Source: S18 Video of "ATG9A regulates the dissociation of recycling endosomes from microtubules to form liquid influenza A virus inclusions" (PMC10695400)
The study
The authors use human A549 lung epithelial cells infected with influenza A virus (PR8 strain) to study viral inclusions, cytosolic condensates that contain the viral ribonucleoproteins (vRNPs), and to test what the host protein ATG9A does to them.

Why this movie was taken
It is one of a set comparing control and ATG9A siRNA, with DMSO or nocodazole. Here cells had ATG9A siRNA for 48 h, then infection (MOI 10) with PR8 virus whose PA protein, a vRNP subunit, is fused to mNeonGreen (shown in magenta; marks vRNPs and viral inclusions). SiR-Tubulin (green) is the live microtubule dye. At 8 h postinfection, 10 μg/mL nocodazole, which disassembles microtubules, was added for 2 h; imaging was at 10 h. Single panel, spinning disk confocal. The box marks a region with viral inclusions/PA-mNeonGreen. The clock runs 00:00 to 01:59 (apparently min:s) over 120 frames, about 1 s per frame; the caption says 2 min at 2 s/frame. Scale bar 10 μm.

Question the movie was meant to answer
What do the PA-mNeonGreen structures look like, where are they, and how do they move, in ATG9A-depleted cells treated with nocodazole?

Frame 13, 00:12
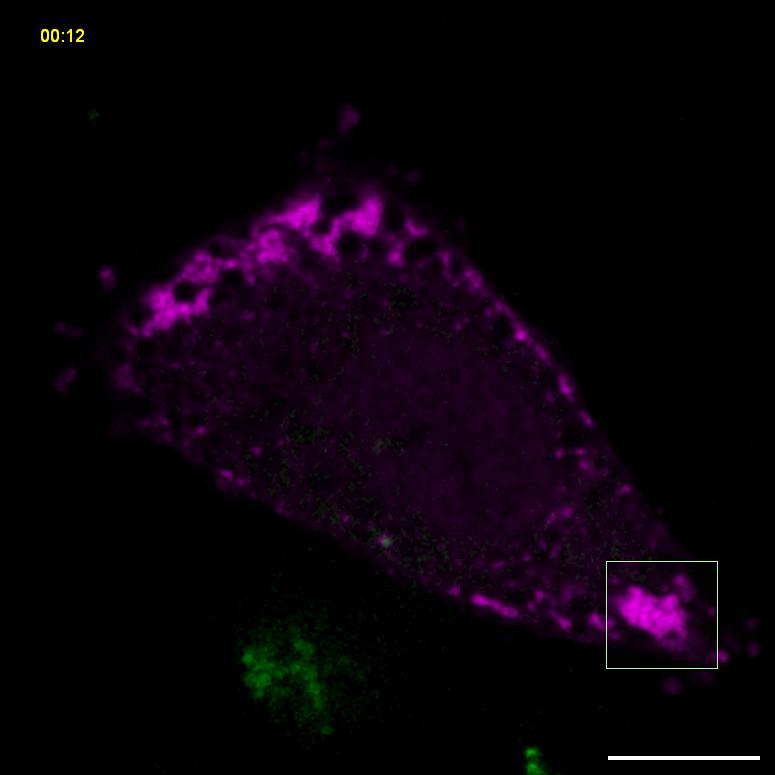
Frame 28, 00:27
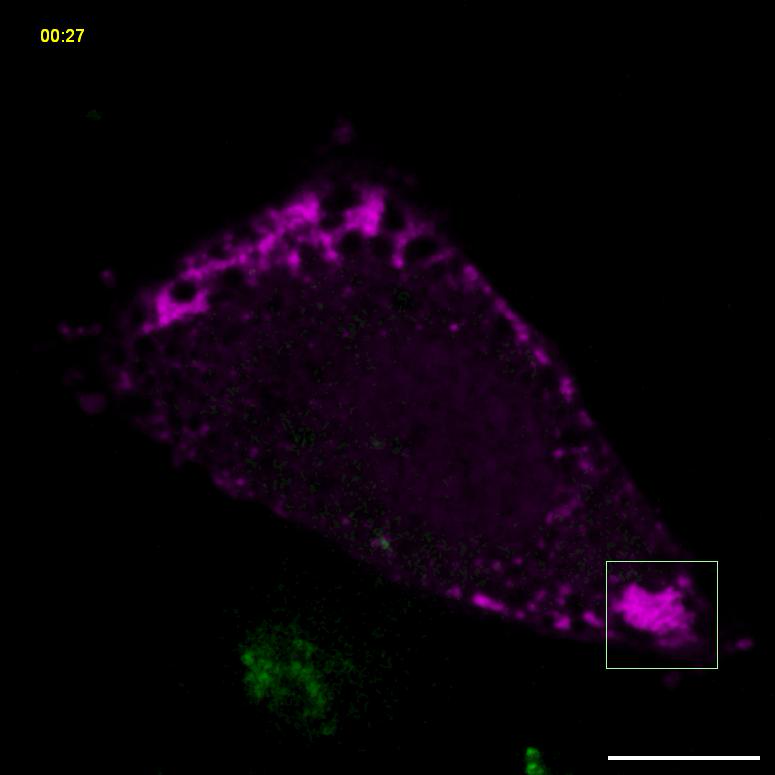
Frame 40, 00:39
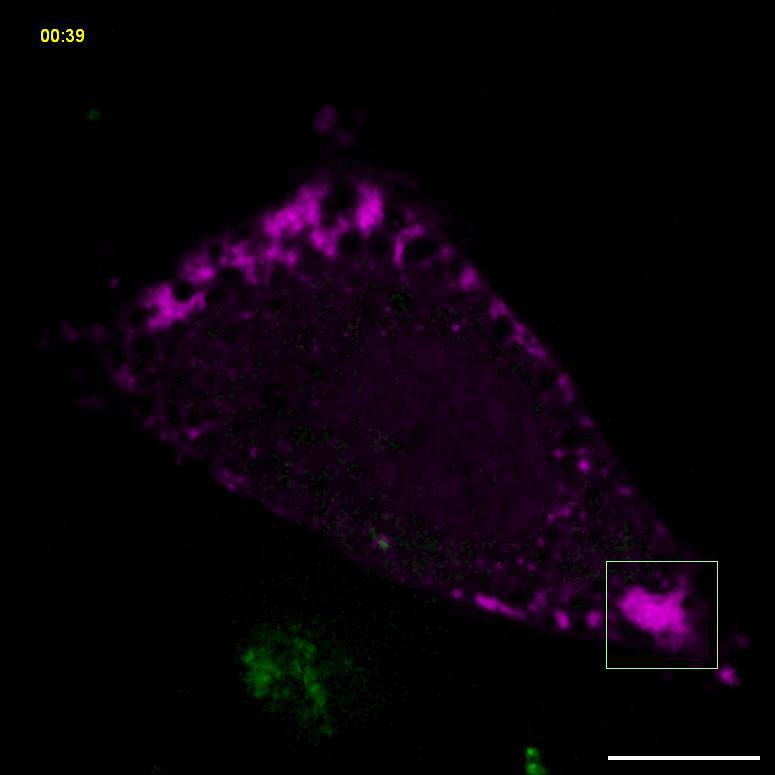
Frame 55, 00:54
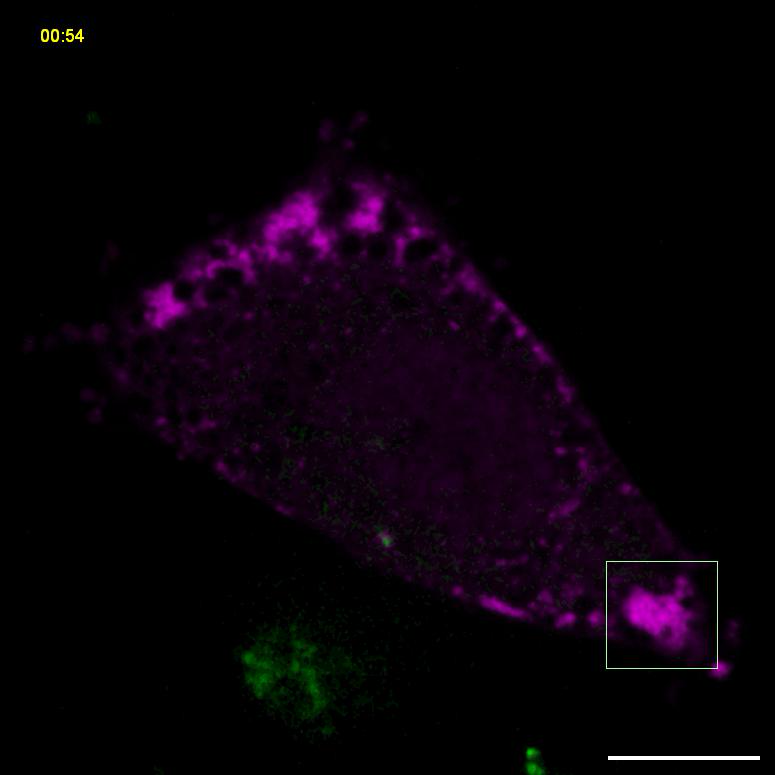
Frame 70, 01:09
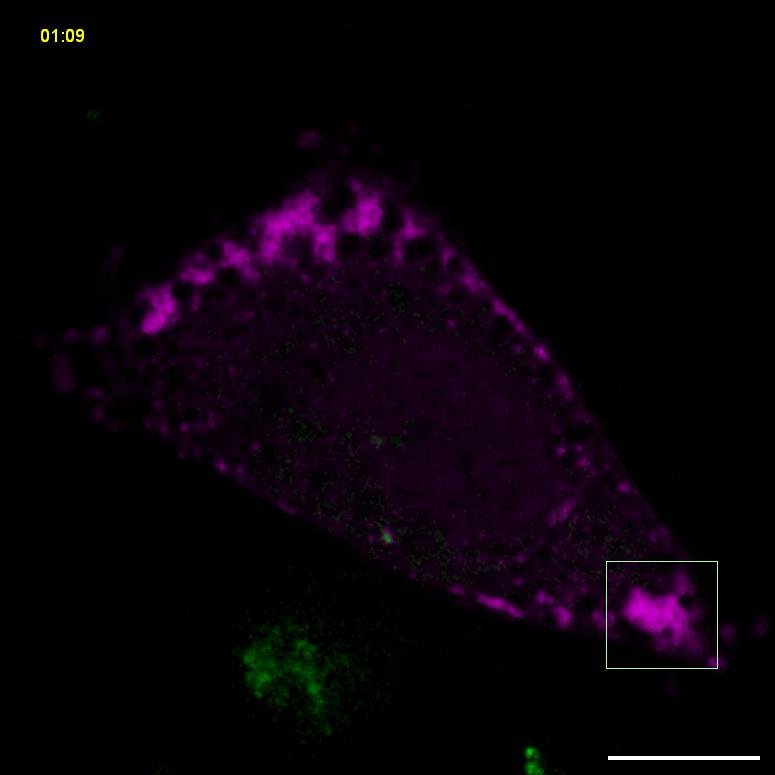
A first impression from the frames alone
VRNP-rich inclusions keep joining and splitting within seconds although no microtubules are visible. Seen: PA-mNeonGreen in the mid-band links into a strand (about frame 28), breaks into clumps (40-41), meshes (55), forms a strand (62-65), breaks (69-70), relinks almost end to end (96-100) and parts again (103-106). There is no obvious net coarsening. Established: the earlier work cited in the notes reported that nocodazole sharply reduced inclusion fusion and fission. Inference: frequent reversible contact here is unexpected for nocodazole alone. It may mean that ATG9A loss leaves inclusions as a loose, linkable membrane network whose remodelling no longer needs microtubules. Residual microtubules or out-of-plane movement are alternatives.

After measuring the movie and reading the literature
Flu clumps slowly relink without visible microtubules
In one flu-infected cell lacking ATG9A and treated with nocodazole, one bridge (1 of 3 measured) in a band of viral material at the cell edge thins, relinks and parts again over tens of seconds; the one control nocodazole cell also shows joining and parting, so an ATG9A effect is not shown.

What is missing comes first. An ATG9A claim needs several cells per condition, volumetric imaging and exchange by photobleaching; none can be run on these files. There is one siATG9A nocodazole cell and one control nocodazole cell. A test of whether gaps coincide with dark spaces failed.

What is seen: in 1 of 3 measured necks of the cortical band, vRNP material thins, relinks and parts. The weakest point of the bridge between lower mass and mid-band falls to 32-34 near frames 67-70, recovers to 82-86 near 94-100 and ends near 30, about eight times the frame noise. A second neck thins and recovers once; the third stays linked. There are no repeated frames, shifts or global focus changes, and no microtubule filaments are visible. The cycle takes tens of seconds. Most second-scale joining and splitting is threshold flicker: 34 raw crossings become 7 after smoothing, and a static image with real noise often gives similar counts.

The control nocodazole cell, 1 of 1, also shows it: one pair links and unlinks, another thins and recovers, and one body divides. Event comparisons are mixed. Noise-resistant counts per object are higher in the ATG9A cell at most levels, but per area they are equal or lower at most levels. Whole-movie counts without a noise null mostly favour the ATG9A cell. The band also changes pattern faster than every control nocodazole region measured (0.70 against 0.83-0.96), while the boxed mass in the same cell is stable at 0.93. These leave a looser ATG9A-depleted network open but not shown. Display saturation differs greatly between the two movies.

The likeliest reading is crowded, soft vRNP material being deformed beside dark round spaces without microtubules. The spaces are seen by eye; what drives the movement is untested. Cell tips move, but the edge next to the mid-band barely does, and earlier work found no effect of latrunculin A on fusion or fission. Local movement out of the plane remains possible.

The paper's tracking disagrees between markers: with nocodazole, ATG9A depletion gives lower PA-mNeonGreen displacement (S7E) but higher Rab11a displacement (Fig 6H). It does not count joins and splits here, and an earlier fusion/fission panel was removed in review. The nearest work, PMC6946661, already showed PA-tagged vRNPs keep much of their motion in nocodazole; PMC6456594 found fusion and fission greatly reduced. What is left as new is one slow relinking cycle in one ATG9A-depleted cell.

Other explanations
1. ATG9A loss leaves a loose linkable network with microtubule-independent remodelling: about 0.15. For: reticulate band; faster decorrelation; whole-movie events per object higher than S17 at all three levels (1.41/1.13, 2.57/0.75, 1.88/0.34); hysteresis events per object higher at levels 60-90; published Rab11a displacement with nocodazole is higher in siATG9A than siNT (6.047 against 3.048). Against: hysteresis events per area are equal to or lower than the S17 left cluster at levels 50, 60 and 90, though about equal at 70; 1 of 1 controls also links and parts; published PA-mNeonGreen displacement with nocodazole is lower in siATG9A (0.809 against 1.730); the boxed mass in this same cell is stable (0.93).
2. Out-of-plane movement or unresolved overlap: about 0.15 as the whole cause, likely a contributor. Single plane; stable global sharpness does not exclude local z movement.
3. Threshold flicker: accounts for most second-scale events, not for the slow neck swing.
4. Residual microtubules: about 0.05. No filaments seen, but short or unlabelled ones are not excluded.

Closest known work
Nearest: PMC6946661 (opened): in A549 cells infected with H1N1pdm PA::GFP, vRNP puncta keep a significant part of their motion in nocodazole with no change in arrest coefficient; it discusses ER oscillation. Same: PA-tagged vRNPs, A549, nocodazole. Differs: puncta tracked in volumes, no ATG9A depletion, no join/split count.
PMC6456594 (opened): nocodazole greatly reduced fusion and fission and moved inclusions to the plasma membrane; latrunculin A had no effect on events. No ATG9A knockdown.
PMC10154025 (opened): inclusions still rearrange internally after bleaching in nocodazole. No ATG9A.
PMC10695400 (source, opened).
PMC10607852 (search listing only).
Left as new: one slow relinking cycle at one neck in one ATG9A-depleted nocodazole cell, with no demonstrated ATG9A dependence.

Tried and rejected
First sampling line missed the band centre and was redone (replaced by). Whole-movie join/split counts went against my reading: this movie exceeds S17 per object at all three levels and per area at 90 and 120 (0.79 against 0.35, 0.65 against 0.17), with the reverse per area only at 60 (0.38 against 0.55). I give them little weight because they have no noise null and depend on display brightness and density. Counts without hysteresis are rejected because the null matches them in several settings; even the hysteresis null was not always zero (S17 bottom 1 at level 70; S15 up to 2). A first null run returned nothing. Void tracking drifted into the cytoplasm and was discarded. The S17 necks use fixed anchor points, so they are rough.

